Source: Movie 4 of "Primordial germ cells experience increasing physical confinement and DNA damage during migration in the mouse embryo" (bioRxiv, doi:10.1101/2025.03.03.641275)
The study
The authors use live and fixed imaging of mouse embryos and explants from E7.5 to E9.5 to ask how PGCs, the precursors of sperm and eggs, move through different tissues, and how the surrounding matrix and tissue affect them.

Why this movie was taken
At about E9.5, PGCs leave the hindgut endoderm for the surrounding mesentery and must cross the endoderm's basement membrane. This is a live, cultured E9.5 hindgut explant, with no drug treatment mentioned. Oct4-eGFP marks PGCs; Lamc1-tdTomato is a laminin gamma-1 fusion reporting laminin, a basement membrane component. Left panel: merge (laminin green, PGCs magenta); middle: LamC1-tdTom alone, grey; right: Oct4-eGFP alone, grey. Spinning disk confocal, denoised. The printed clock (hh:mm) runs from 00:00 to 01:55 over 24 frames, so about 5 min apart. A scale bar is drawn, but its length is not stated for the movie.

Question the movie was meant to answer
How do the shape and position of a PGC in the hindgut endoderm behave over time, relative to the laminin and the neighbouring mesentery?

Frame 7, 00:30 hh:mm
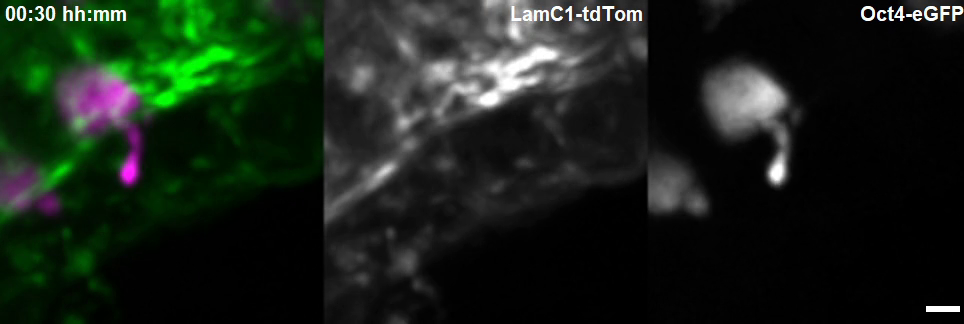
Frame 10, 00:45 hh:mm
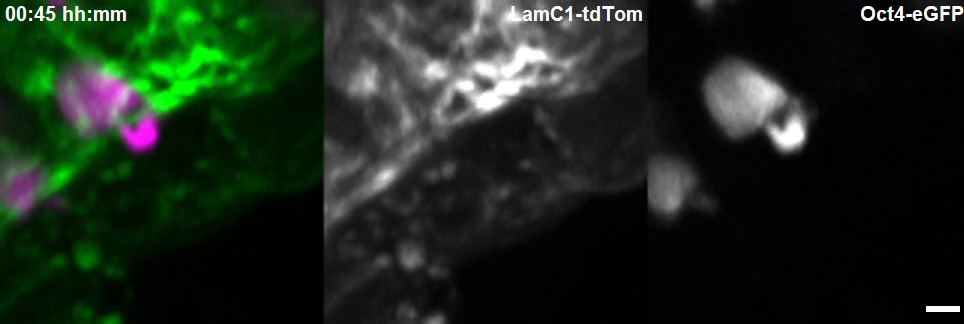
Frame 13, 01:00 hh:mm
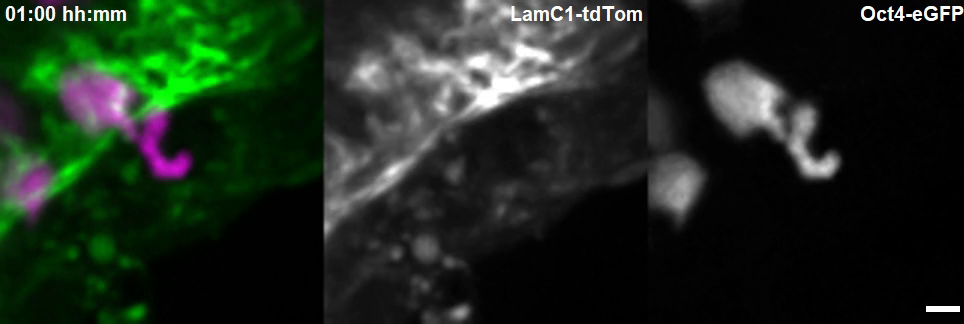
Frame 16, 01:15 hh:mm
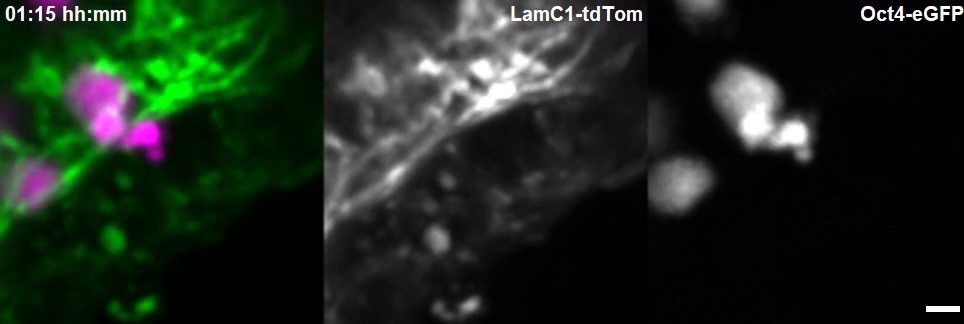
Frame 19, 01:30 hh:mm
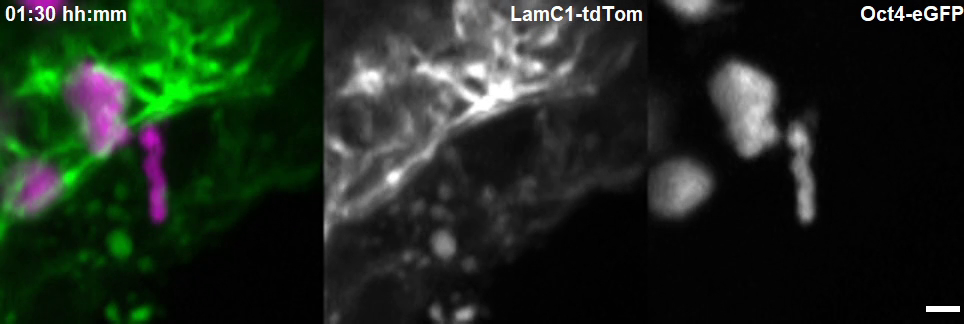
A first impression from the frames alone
Extension and compaction may alternate with a period of about 25-30 minutes. Seen: the process is stubby at 00:25, long at 00:30-00:35, a compact cup at 00:45, long and curled at 01:00, a dense lobe at 01:10-01:15, longest at 01:25-01:30, and a bead at 01:35. Extended states are therefore roughly 25-30 min apart, with a compact, bright state between them, and the last extension is the longest. The notes describe each shape but not a rhythm. Inference: one reused protrusion may go through a load-and-extend cycle (contractility, membrane store or actin oscillation) instead of random probing. Three cycles at 5 min sampling in one cell is weak evidence, and tilt out of the plane could mimic some of the shortening.

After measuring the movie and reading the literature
Three germ-cell arm extensions, no proven rhythm
One mouse germ cell pushed out an arm three times about 25 minutes apart, which the authors almost certainly already plot; three peaks in one cell are too few to show a rhythm or its cause.

What cannot be tested comes first. The movie has no 3D volumes, no actin or myosin reporter and no inhibitor, so a load-and-extend mechanism is untested, and three peaks in one cell cannot establish a period.

At E9.5 a primordial germ cell (PGC) still in the hindgut wall pushes a cytoplasm-filled arm towards the mesentery. The shape sequence is real. From a fixed body disc, reach peaks at 00:35, 01:00 and 01:25-01:30 (82, 88, 117-119 px), with minima near 00:25, 00:45 and 01:15 (27, 46, 52); the last extension is longest (shapes).

The rhythm is weak. Against noise with the same short memory p is 0.046 over frames 1-20 and 0.080 over the stated frames, but 0.12-0.20 without a pre-chosen lag. A stronger result came from masks that absorbed the arm and was discarded. The negative is weak too: at 20 points an oscillator as large as the noise is found only 40% of the time.

GFP outside the body gives mixed evidence. At the first compaction it rises rather than falls, and frames 9-12 show a hairpin of two arms, which suggests folding or tilt. At the second it falls about 40% and recovers, and overall it correlates with length (r about 0.5), as real retraction would. Saturated lobes make these values lower bounds. The final shortening coincides with GFP loss in both PGCs. A faint second process in frames 7-8 makes 'one reused protrusion' doubtful.

The spacing was found in 1 of 6 measured cells. The neighbour has bumps 15-20 min apart and then stays compact; four cells in Movies 1, 2 and 5 show no excess autocorrelation at 22-32 min, with imperfect tip tracking.

The source paper already holds the observation. Fig. 3e shows this cell, and 'cell 1' of Fig. 3f peaks near 20, 45 and 70 min. My digitised copy matches my measurement at r=0.96, beyond all 4,000 noise traces (maximum 0.83). By eye 1 of 4 plotted cells has this spacing. The text says protrusions 'rapidly extend and retract' and can be multiple, with no period found; the 2026 published version, the nearest known paper, repeats this. Supplementary Figs 1-3 add no time course.

Verdict: true shapes, almost certainly already plotted; rhythm unproven; mechanism untested. Many cells in 3D at shorter intervals would settle it.

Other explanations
1. Tilt or focus change of a constantly long finger, about 15% as main cause. FOR: GFP does not fall in frames 10-11; frames 9-12 look folded; both PGCs fade together at the end. AGAINST: the frame 5-6 stub holds 170-200 GFP against 1000+ extended; GFP dips about 40% in frames 15-17 (saturation makes the dip size uncertain).
2. A true 25-30 min oscillator, about 15%. FOR: near-equal intervals, borderline p, GFP dip and recovery in the second compaction, low power of the negatives. AGAINST: no such lag in 5 of 6 measured cells; negative GFP autocorrelation at that lag; rise instead of fall at the first compaction; lag chosen after looking.
3. Several protrusions taking turns, about 5% as sole cause. FOR: faint remnant beside the finger in frames 7-8, two arms in frame 9, multiple protrusions in the text. AGAINST: one process dominates from frame 12. A partial contribution is compatible with the best reading and weakens 'one reused protrusion'.
4. Display scaling or saturation: below 1%; affects brightness, not tip position.

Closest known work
Nearest: PMC12998503 (opened, passages read), the published source: same cell type, same rapid extend-and-retract protrusions, length traces in Fig. 3J; differs only in stating no period. What is left as new is the suggestion of a 25-30 min interval, which is not established. PMC10605924 (opened, passages read): cancer-spheroid cells extend and retract long protrusions through basement membrane at about 21-25 um/h, myosin II needed; same act, different cell, no period in the passages read. PMC9090490 (opened, passages read): T cells in 3D matrix oscillate in shape about every 100 s; same kind of claim, about 15 times faster. Abstract or opening only: PMC10110502 (zebrafish PGC protrusion type varies with tissue), PMC5010735 (run and tumble phases), PMC7380942 (Rac1/Rho oscillations), PMC10202956 (podosome oscillation). Four literature searches on PGC protrusions, rhythms or membrane breaching found no mouse PGC period.

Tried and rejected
Opening-based body masks swallowed the arm base in frames 9-12 and exaggerated the rhythm; replaced by a fixed disc. Spectral peak near 27 min rejected for the same reason. Frame 21 onward excluded because GFP has nearly gone. My first draft assumed a 10 um bar, called GFP 'one slow rise and fall', and said the second PGC extends once: a check and a second look corrected all three. Files listed as Movies 2 and 3 are swapped in content: file03 is the E7.5 Lamb1 movie, file04 the LifeAct movie.

